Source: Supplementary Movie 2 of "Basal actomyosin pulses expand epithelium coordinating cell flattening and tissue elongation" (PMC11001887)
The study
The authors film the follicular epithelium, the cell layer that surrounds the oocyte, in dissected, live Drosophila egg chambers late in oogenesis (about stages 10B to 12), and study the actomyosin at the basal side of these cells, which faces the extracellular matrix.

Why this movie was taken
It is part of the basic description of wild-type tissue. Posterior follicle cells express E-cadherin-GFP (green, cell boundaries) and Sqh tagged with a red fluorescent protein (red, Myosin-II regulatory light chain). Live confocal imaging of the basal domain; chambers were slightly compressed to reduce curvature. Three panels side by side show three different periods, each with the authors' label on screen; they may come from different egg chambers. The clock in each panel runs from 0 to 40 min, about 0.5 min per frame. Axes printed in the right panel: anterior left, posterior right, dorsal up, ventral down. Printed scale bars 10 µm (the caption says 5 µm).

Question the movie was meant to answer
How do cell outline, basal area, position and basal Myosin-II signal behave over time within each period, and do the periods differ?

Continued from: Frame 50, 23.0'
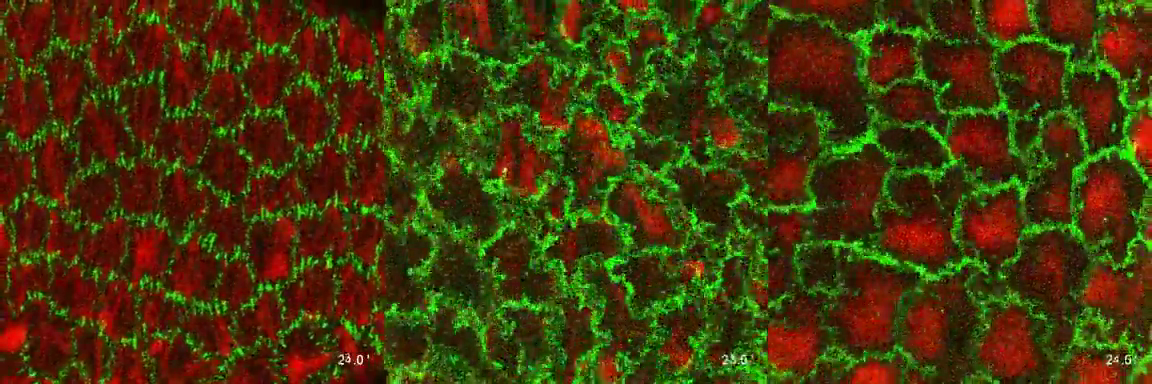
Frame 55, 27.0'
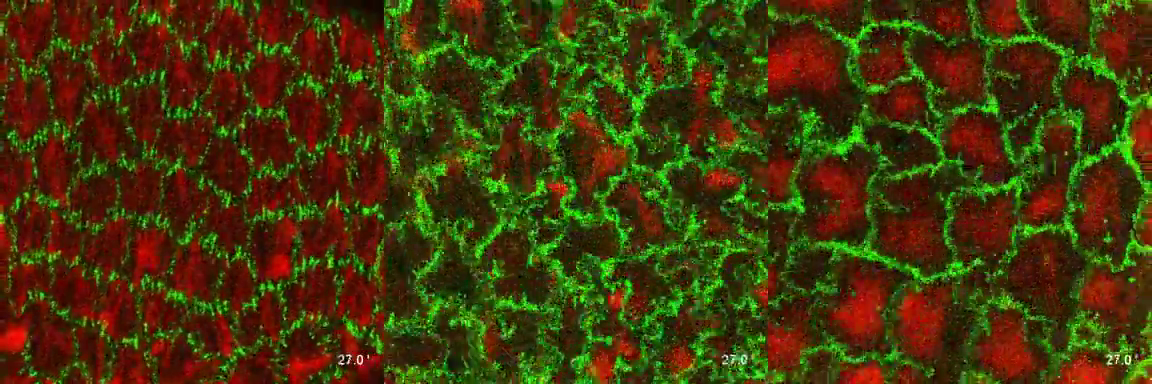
In the increasing and spreading period, the central follicle cell reactivates just as the ventral compartment beside the incomplete boundary ends its quick second pulse. Sqh in the central cell first strengthens along its posterior-ventral side, then mostly late extends dorsally into a broad medial domain. That order fits local assembly spreading across the basal cortex, or cortical flow, again without obvious basal collapse. The ventral compartment and the oval posterior cell fade steadily from intense to diffuse. The large dorsal cell reloads, and the small cell dorsal to the still-empty rounded cell builds a compact disc again. The boundary beside the ventral compartment is once more only a short E-cadherin spur, so its earlier clarity is weaker support for two separate cells than I suggested.

In ruffling, the recently loaded mid-field cells unload at different rates, while a posterior patch and several ventral ones strengthen amid persistent folds. Pre-wave outlines and fibres hold.

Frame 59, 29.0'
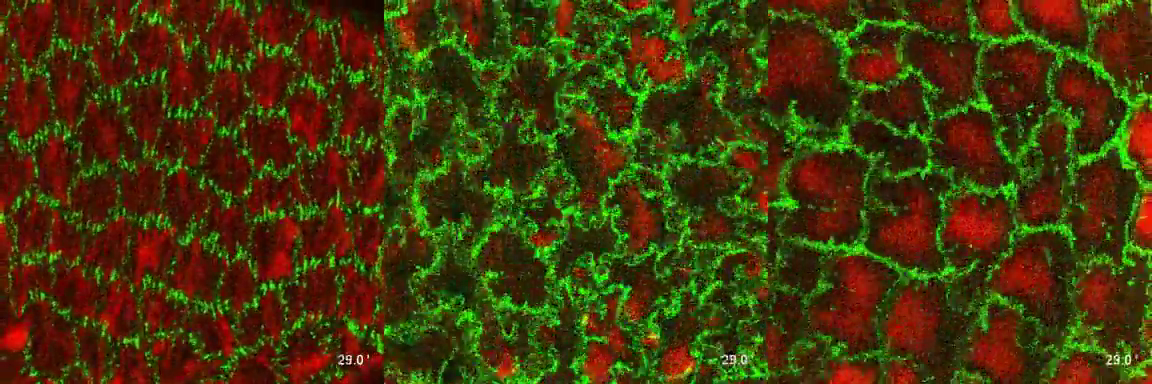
In the increasing and spreading period, the mid-field follicle cells relaxing at 27.0' rebuild basal Myosin-II together. The ventral compartment beside the E-cadherin spur starts from a small medial patch and broadens quickly. The oval posterior cell follows, rising steadily to an intense domain, and the empty cell to its ventral-posterior side also fills, mostly from its posterior side. Sqh in the compartment now extends dorsally past the spur's free end without a break, which shifts the balance back toward one cell with an infolded membrane.

The two bright ventral cells meanwhile become more diffuse, and the angular border between them and the loading compartment smooths into a curve. Changing relative tension could explain this, but basal areas barely change. The large dorsal cell also dims, while a dorsal-posterior cell loads strongly.

In ruffling, a dorsal cell builds a rounded Sqh disc as posterior and small mid-field patches fade; folds persist. Pre-wave outlines and fibres hold, with only a couple of brighter ventral cells softening.

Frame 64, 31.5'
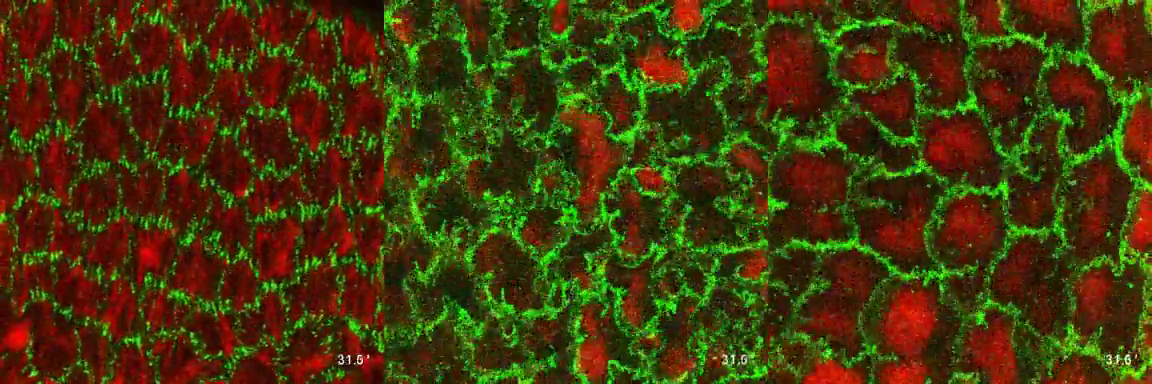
In the increasing and spreading period, the ventral compartment beside the spur ends its pulse ahead of the oval posterior cell, though both had loaded together. Sqh in the compartment falls early and steadily to a weak patch, still continuous past the spur's free end. The oval cell dims more slowly and stays filled, while its anterior border changes from nearly straight to bowed toward the compartment. Either residual tension rounds the oval cell or the relaxing compartment yields to it; the broadened E-cadherin band there suggests a tilted lateral membrane, so true basal area change is uncertain.

The cell ventral-posterior to the oval one also empties, but the rounded ventral cell rebuilds an intense, compact domain as its anterior neighbour fades. Just dorsal to the oval cell, Sqh peaks near 30', then disperses anteriorly, consistent with spreading or partial disassembly.

In ruffling, an elongated mid-field cell loads steadily and a small nearby patch follows, while a ventral patch fades amid persistent folds. Pre-wave cells keep their outlines and fibres.

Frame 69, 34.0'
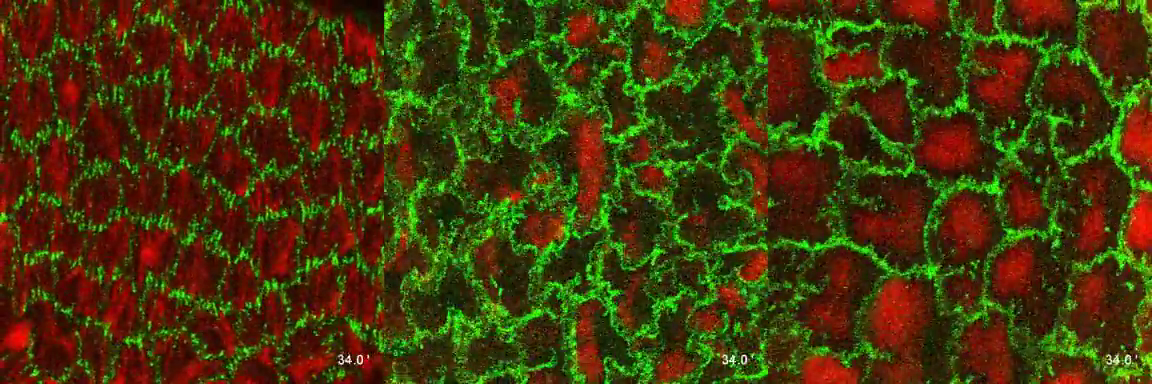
In the increasing and spreading period, the ventral compartment beside the spur reactivates almost as soon as it has emptied. Sqh builds from the weak patch into a broad domain by about 33.0', then disperses by 34.0'. Far from constricting, the compartment starts to widen again after some ten minutes near 13 µm, reaching about 15 µm along the anterior-posterior axis, mainly as its anterior border moves away. As the signal spreads it bends dorsally around the spur's free end, further favouring one cell with an infolded membrane. The oval cell keeps dimming meanwhile, then regains some medial Sqh late, so these partners now cycle out of phase. The cell ventral-posterior to it refills into a compact domain, mostly after 32.5', and a small neighbour to its posterior loads last. The rounded ventral cell's domain broadens while staying strong.

In ruffling, the elongated mid-field cell's Sqh condenses into a narrow, straight strip, possibly pulling its flanking junctions in, though folding could also narrow it. The dorsal disc fades as dorsal-anterior, mid-ventral and posterior cells load.

Pre-wave outlines and fibres hold; one dorsal-anterior cell gains a small Sqh patch.

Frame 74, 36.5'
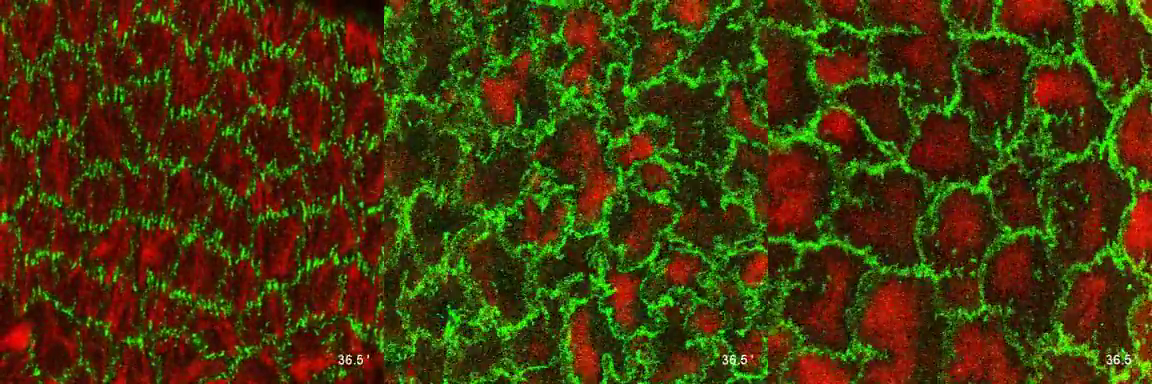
In the increasing and spreading period, the spur-bearing cell expands its basal face as its Myosin-II stays low. Its Sqh falls to a weak, even signal while it widens from about 15 to 17 µm along the anterior-posterior axis, its anterior border moving away while the border with the oval cell holds. Low basal contractility probably lets it yield to neighbours or spread actively. Just dorsal to it, the rounded cell that pulsed twice early and then stayed nearly empty for some twenty minutes refills to a compact disc after 35.5', so long silence does not mean lost capacity.

Basal Myosin-II also loads on only one side of a cell in the dorsal-posterior part of the field. Faint Sqh there strengthens into a broad dorsal band, most intense near the anterior border by 36.5', while the ventral part, beyond fragments of E-cadherin, stays nearly empty. An infold could divide one basal cortex, or the fragments could mark a poorly resolved cell border.

In ruffling, the narrow Sqh strip disperses dorsally and stays brighter ventrally as its domain widens. This fits the earlier idea that Myosin narrowed the cell, though refolding could do the same. Small posterior neighbours load and a mid-ventral cell strengthens. Pre-wave outlines and fibres hold.

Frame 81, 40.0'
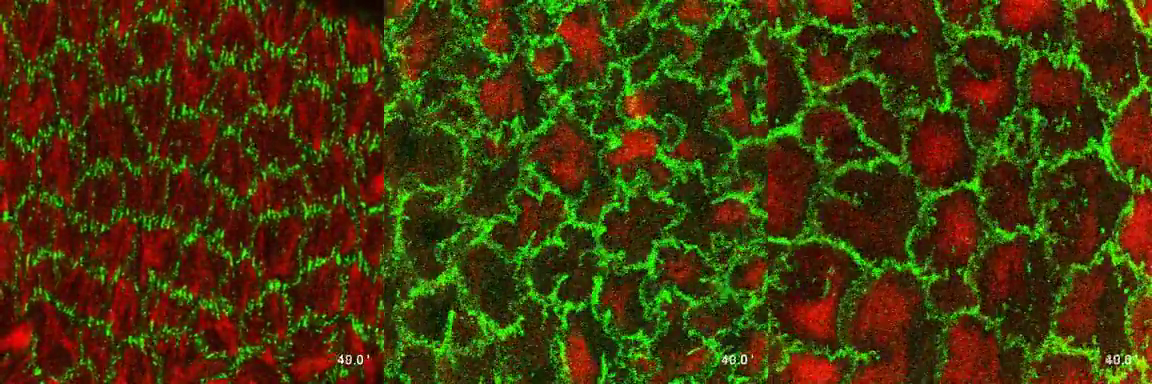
In the increasing and spreading period, follicle cells are still exchanging basal Myosin-II asynchronously as the record ends, on a sheet that has lengthened by about a third along the anterior-posterior axis and hardly at all dorsal-ventrally. The spur-bearing cell, now with little Sqh, reaches about 18.5 µm, twice its width at 8.0', with only a short E-cadherin spur inside one continuous basal face; this favours a single infolded cell. The oval cell behind it narrows slightly as it regains Sqh. Single pulses still do not predict basal area, but sustained low Myosin here accompanies expansion.

The large anterior-edge cell unloads to a diffuse remnant. Ventral to it, the next cell gathers Sqh into an intense patch at its ventral end by 39.0'. The rounded ventral cell peaks near 38.0', then weakens. Dorsally, one cell builds a band late, while the half-loaded dorsal-posterior cell dims.

In ruffling, the strip-bearing cell's Sqh spreads into a broad dorsal domain as the outline rounds, which fits relaxation after local tension. The tissue has also expanded modestly, by roughly 15% in area and mostly since about 24', and several anterior-ventral borders look smoother, perhaps through lost slack.

Pre-wave outlines stay within 1-2% of their starting size. The periods differ in Myosin organisation, junction shape and spreading, but the movie does not show one becoming another.

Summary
Follicle cells couple basal actomyosin to the matrix and to neighbours through adhesion, so shape reflects the balance of pull, resistance and junctional slack. In pre-wave, cells keep their places, outlines and roughly dorsal-ventral Sqh fibres for 40 min; a few ventral cells slowly gather Sqh patches, one from about 13' and at its highest from 23' to 33'. In ruffling, junctions are deeply folded and small Sqh patches come and go within minutes, such as the crescent that peaks near 8' and loses its anterior arm while its posterior patch lingers. From about 24' the ruffled tissue expands modestly and some outlines become less convoluted. In increasing and spreading, medial Sqh loads and unloads asynchronously, typically every four to six minutes. One rounded cell peaks near 9' and 14', stays nearly empty for some twenty minutes, then refills at 36'. Sqh often starts locally and spreads. Beneath these pulses the sheet steadily stretches along the anterior-posterior axis, by about a third in 40 min, with little dorsal-ventral change. The spur-bearing cell doubles its width, from about 9 to 18.5 µm, the last part after 32' as its Sqh stays low.

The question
Largely answered. The periods differ in outline, Myosin-II and growth: stable polygons with fibrous Myosin-II and no measurable area change (1-2%) in pre-wave; folded junctions, small transient patches and roughly 15% area gain in ruffling; smoother outlines, broad pulsing medial domains and about 40% area gain in increasing and spreading. Cells there move anteriorly by about 13 µm near the posterior side and 22 µm near the anterior side. That gradient is stretch, not simple sample drift, although rolling of the curved surface could exaggerate it. Basal area is only loosely tied to single Sqh pulses. These three panels cannot show that one period becomes another, but another wild-type movie of the study follows one chamber from pre-wave fibres through patchy Myosin to larger cells. Tilted membranes, focus and compression of the middle frames limit fine detail.

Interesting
1. E-cadherin in pre-wave is strongest on borders where Sqh fibres end, as short streaks along the fibre axis (0.0', 40.0'). In earlier follicle cells, filopodia from stress fibres interdigitate dorsally and ventrally with neighbours and carry E-cadherin (PMC7174421), so the streaks may be such contacts. Pattern: fairly sure; cause: likely. Test: mosaic membrane label, laser cuts of fibres.

2. Sqh around the spur sometimes pulsed as separate pools and sometimes ran past its free end (10-34'). By 40' the spur is short within one broad basal face, so an infolded membrane dividing one cortex is now more likely than two cells. Moderately sure. Test: z-stacks, plus Rho and ROCK sensors.

3. Spreading is directional and outlasts many pulses. Dorsal-ventral contractility could bias growth along the other axis, or cells could expand where Myosin stays low, perhaps unfolding ruffled membrane. Direction: fairly sure; cause: unsure. Test: segment cells in volumes, cut along each axis, then activate Rho optogenetically in single cells.

